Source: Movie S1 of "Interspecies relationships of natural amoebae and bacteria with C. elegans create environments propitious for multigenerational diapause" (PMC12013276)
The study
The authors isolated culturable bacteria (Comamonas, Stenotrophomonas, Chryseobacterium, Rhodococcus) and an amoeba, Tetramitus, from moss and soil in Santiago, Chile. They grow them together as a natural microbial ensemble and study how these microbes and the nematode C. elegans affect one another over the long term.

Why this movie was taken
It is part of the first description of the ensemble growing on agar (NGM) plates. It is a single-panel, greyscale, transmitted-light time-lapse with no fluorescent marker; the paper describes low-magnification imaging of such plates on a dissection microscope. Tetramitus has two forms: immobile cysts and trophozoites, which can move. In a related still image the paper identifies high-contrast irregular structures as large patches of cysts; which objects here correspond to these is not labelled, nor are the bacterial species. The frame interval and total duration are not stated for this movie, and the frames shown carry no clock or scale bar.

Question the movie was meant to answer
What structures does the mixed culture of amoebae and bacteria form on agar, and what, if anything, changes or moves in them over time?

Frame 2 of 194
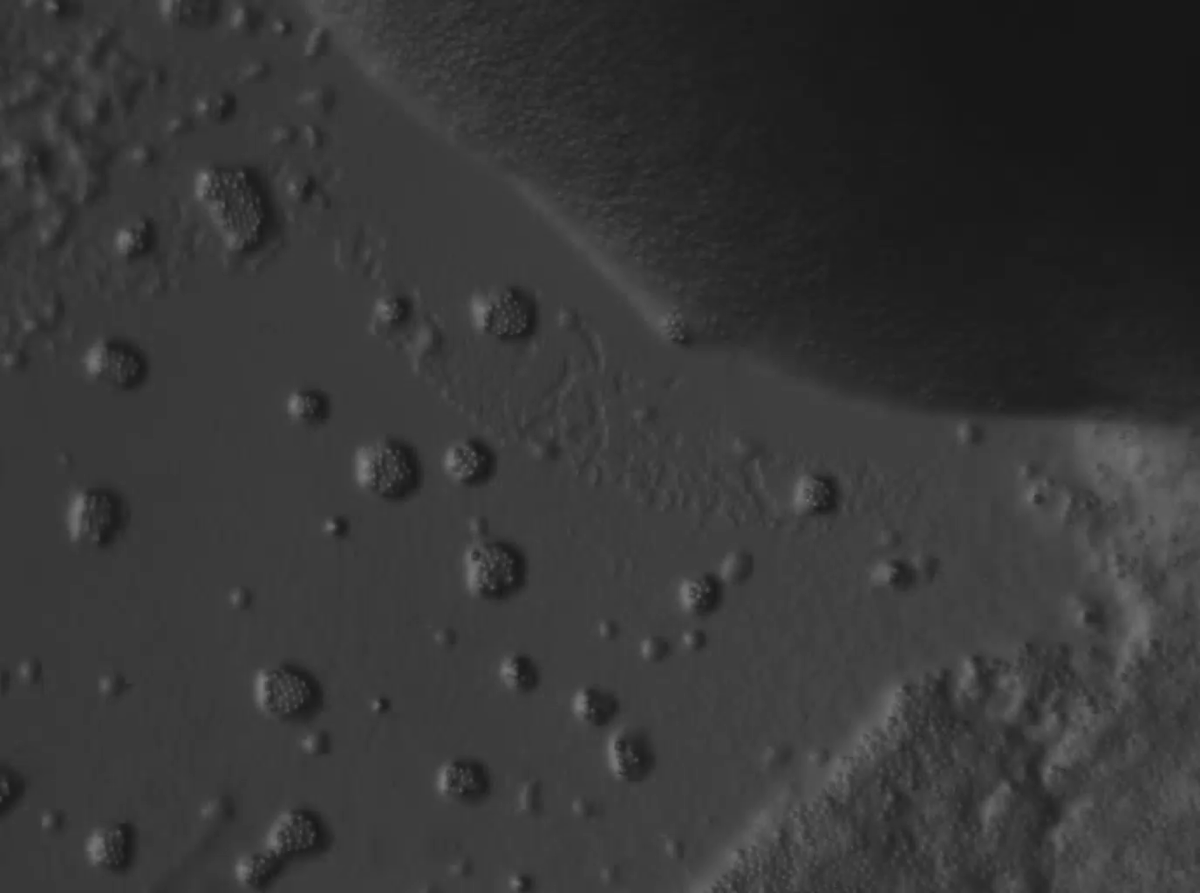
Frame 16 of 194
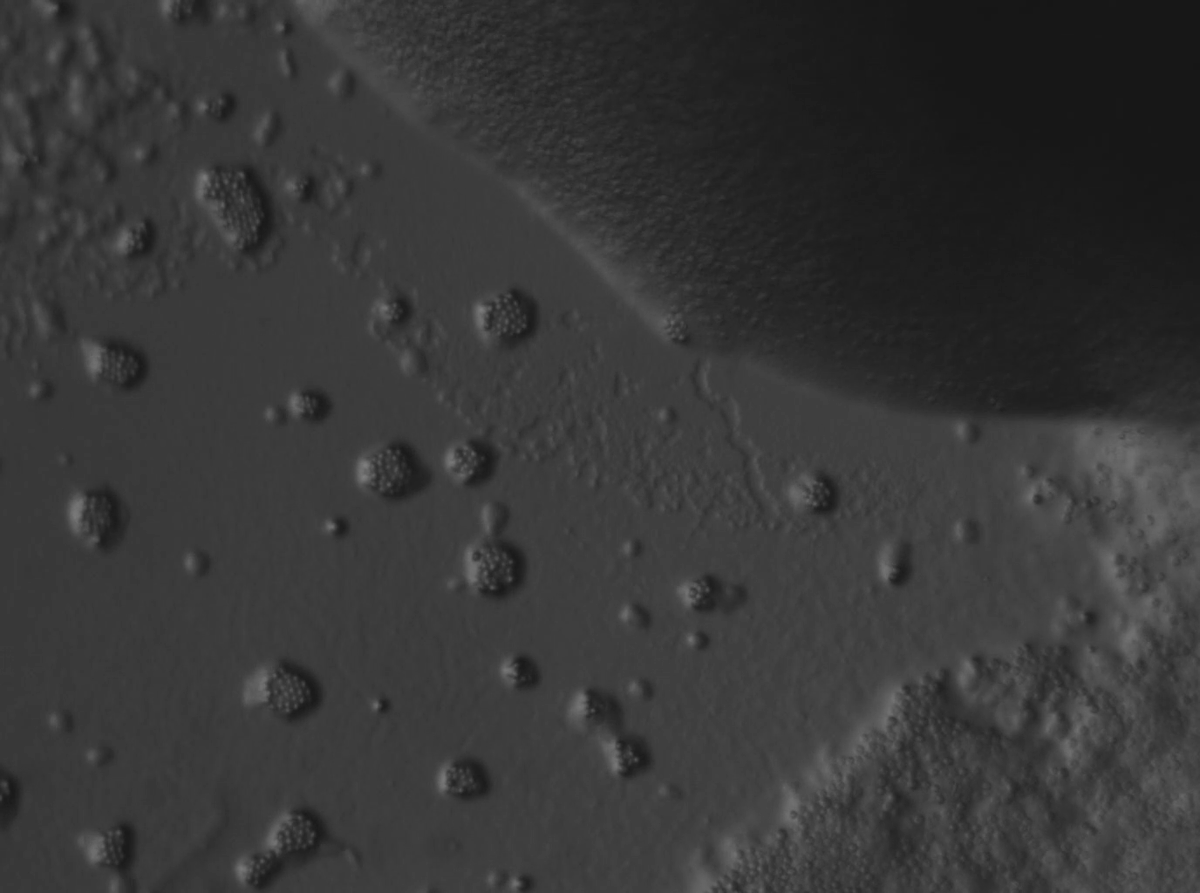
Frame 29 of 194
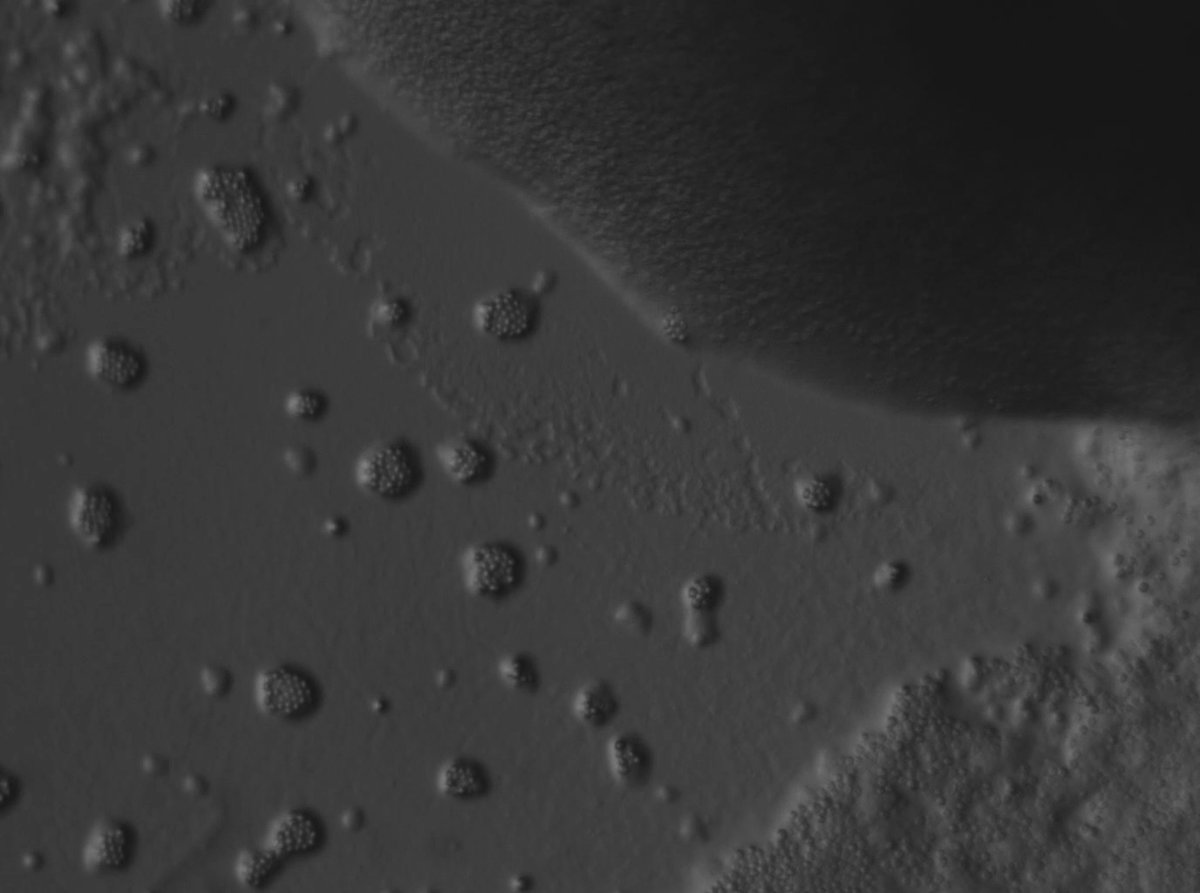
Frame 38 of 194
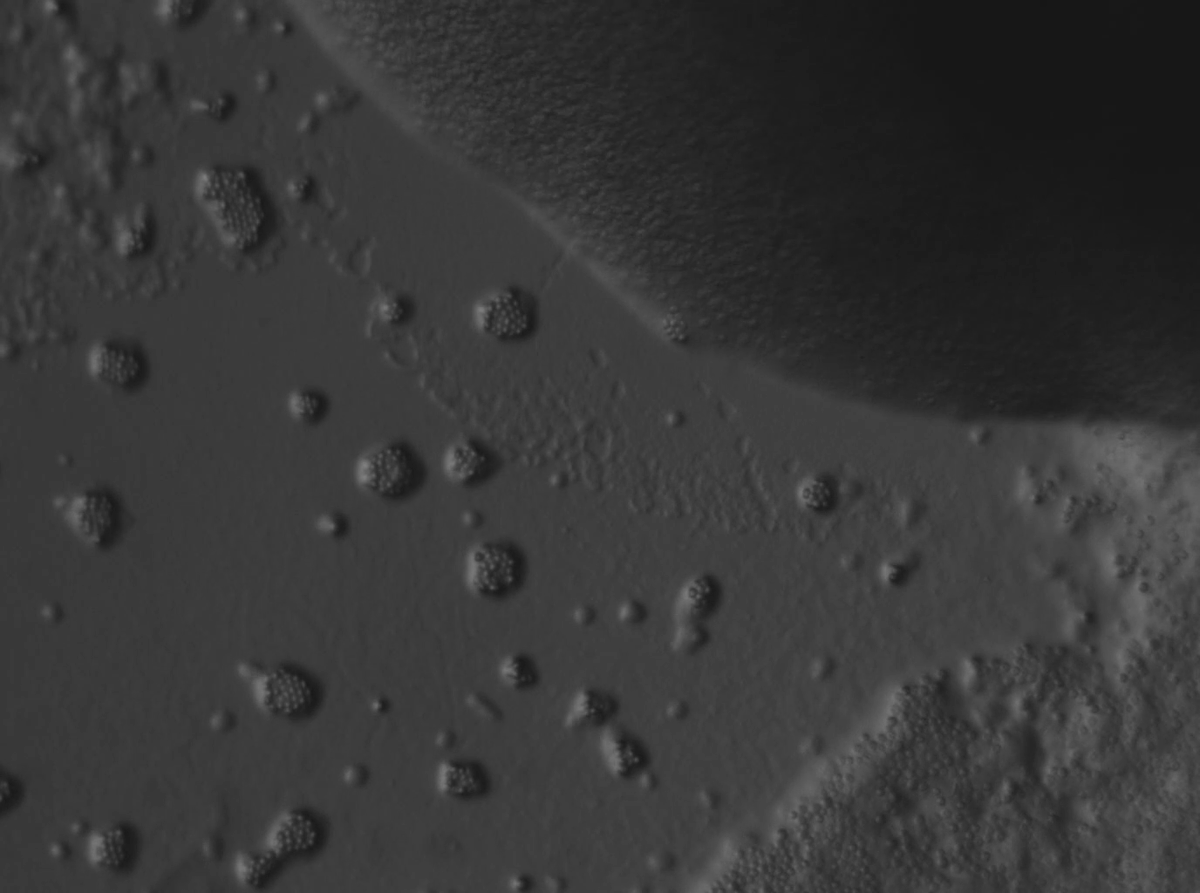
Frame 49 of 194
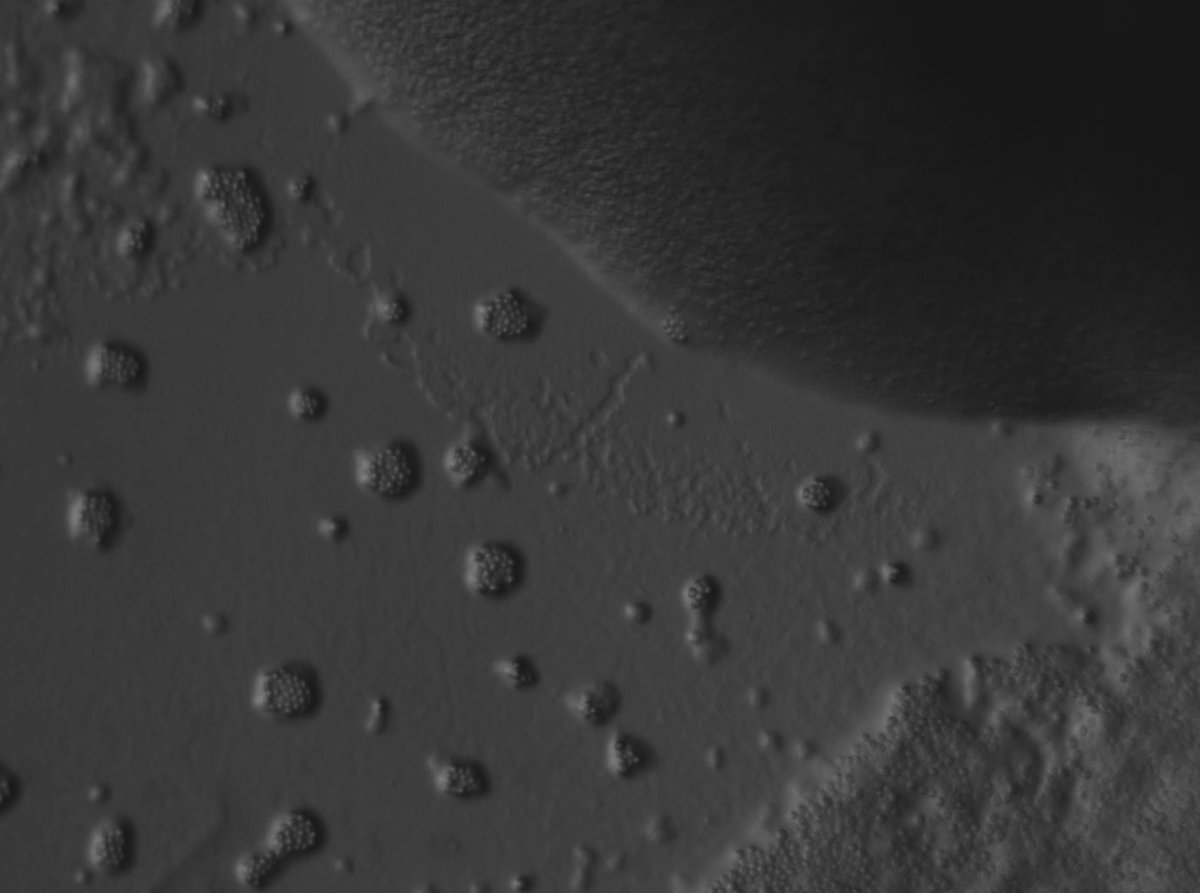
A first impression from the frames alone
The thick mass advances much further where free amoebae are most crowded. The rim moves clearly toward the corner and the nearest mound but barely moves beside the rough patch, and the churning slope extends right up to the advancing edge. Crowded trophozoites could be carrying or pushing the dense material outward, so the front may be a joint amoeba-bacteria structure rather than simple colony growth. Local wetness, nutrients or motile bacteria would also give uneven spreading. Uneven advance is seen; an amoeba drive is inferred.

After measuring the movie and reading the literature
Colony edge spreads unevenly; amoeba role unproven
In one movie, one side of a thick microbial mass spread over the agar four to five times further than the other; the stretch did not match where free amoebae were most active, and whether cells churning inside the mass push the edge remains untested.

One movie, one front: the uneven spread is real, the amoeba explanation is not shown. No amoeba-free plate, label, clock or replicate is available, so cause cannot be tested here.

The field shows a thick mass creeping over agar dotted with cyst mounds and wandering amoebae. Static colonies stay within half a pixel, and the rim can be followed in kymographs. At all 14 corner-facing positions it moved 91-101 px; at the 20 positions towards the rough patch it moved 9-35 px. The right side is slow rather than still. The least movement is at a cyst cluster in the rim that the front slowly engulfs.

Crowding outside does not explain this. Advance correlates negatively with outside activity (rho -0.30). The corner itself is busy, but the equally fast stretch beyond it has less activity beside the rim than the slow side, and 42 amoeba arrivals left rim speed unchanged.

The interior is a better match. Churning just inside the rim follows advance from place to place (0.85), although brightness explains part of it (0.56 after control). But a causal reading needs churning to reach the edge before the edge speeds up. In the transition zone 8 of 9 positions had both a smaller quiet gap and a higher speed later on, 6 of 9 at a stricter threshold. Step by step the link was weak (r -0.19), and where the gap clearly closed, speed had already risen in 3 of 4 positions. On the slow side the gap shrank in 18 of 20 positions while only 6 sped up. An independent activity measure also weakened the link.

Movie S2 leans the other way: its lawn edge is still before amoebae arrive (median 0 px, 13 columns), and the active outline then moves out. This may be amoebae protruding past the bacteria, and it is a different lawn.

The paper calls round objects on such plates pools of bacteria and trophozoites and reports that amoebae favour some sectors. In Figs 1, 7A, S1 and S2 and the passages read, rim advance is not measured. Asymmetric colony growth linked to a partner is known between bacteria (PMC13293705), and fluid can spread colonies without propulsion (PMC12632270).

I favour sector-dependent fluid spreading with cells as passengers (45%) over an internal amoeba push (35%). Drive by free amoebae outside is unlikely (4%). What is new is one measured example, not a mechanism.

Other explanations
Amoebae inside the mass push or fluidise the rim: about 35%. For: rho 0.85 with interior churning (0.56 controlling for brightness); 8 of 9 transition positions have smaller gap and higher speed; within-position r 0.29 overall, shuffle p 0.012, and 0.42, p 0.04 in the transition zone. In S2, rim shift before amoeba arrival is median 0 px (IQR 0-0; 13 columns), afterwards the active outline sits 9.5 px further out (IQR 6-12.5; 35 columns), and with one estimator moves +4 px (26 of 33 columns outward) then +6 px (25 of 35). Against: high-pass activity reduces within-position r to 0.18 (transition) and 0.07 (left); a check as above; lag order unresolved (r 0.46, 0.12, 0.42, 0.51, 0.53 at lags -2 to +2). The S2 outline may be amoebae protruding, its before/after estimators differ, and it is another lawn.
Different species or thickness by sector: about 12%; species unlabelled; paper says amoebae prefer some sectors.
Free amoebae crowded outside drive the rim (the first reader's title): about 4%; negative rho and 42 arrivals with no effect.
Directional growth towards a cue from the corner: about 4%; the fast sector is flat rather than peaked.
Drift, splice: excluded for rim motion. Illumination inflates the churning correlation.

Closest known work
Nearest that I opened: PMC13293705 (passages), Cupriavidus colonies expanding asymmetrically towards sphingomonads and carrying them. Same: uneven colony advance involving another organism. Different: both are bacteria, the partner is outside, controls exist, and surface tension is a suggested cause.
PMC12632270 (passages): 'swashing', osmotic fluid expansion without propulsion; supports the fluid rival; no amoebae.
PMC12013276 (source): mixed pools and sector preference; no rim measurement in passages read.
Abstract openings only: PMC6959979 (non-motile bacteria hitchhike on motile ones and accumulate at the colony boundary), PMC12376047 (hitchhiking on gliding colonies), PMC4690605 (obstacles distort fronts).
Six searches showed no paper on amoebae inside a bacterial mass setting rim speed. What is left as new: one measured example of uneven advance in an apparently mixed amoeba-bacteria mass; no new mechanism.

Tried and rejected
First automatic rim trace locked onto cyst mounds and trails; replaced by corridor tracing. Drift against black frame 1 was meaningless; redone. Outside activity as predictor: wrong sign; arrival-triggered speed change: none in 42 events; lead-lag: unresolved. High-pass activity: within-position link mostly lost. Quiet-gap test: weak, and 3 of 4 testable positions had the wrong order; my earlier statement that speed rises as grains reach the edge is withdrawn as a general claim. Embedded-feature tracking had low correlations on the right side. In S2 many columns were already occupied, or crossed the threshold, near the start, so only 13 give a before-arrival value. Neighbouring positions and columns are not independent; p-values and counts overstate the evidence.

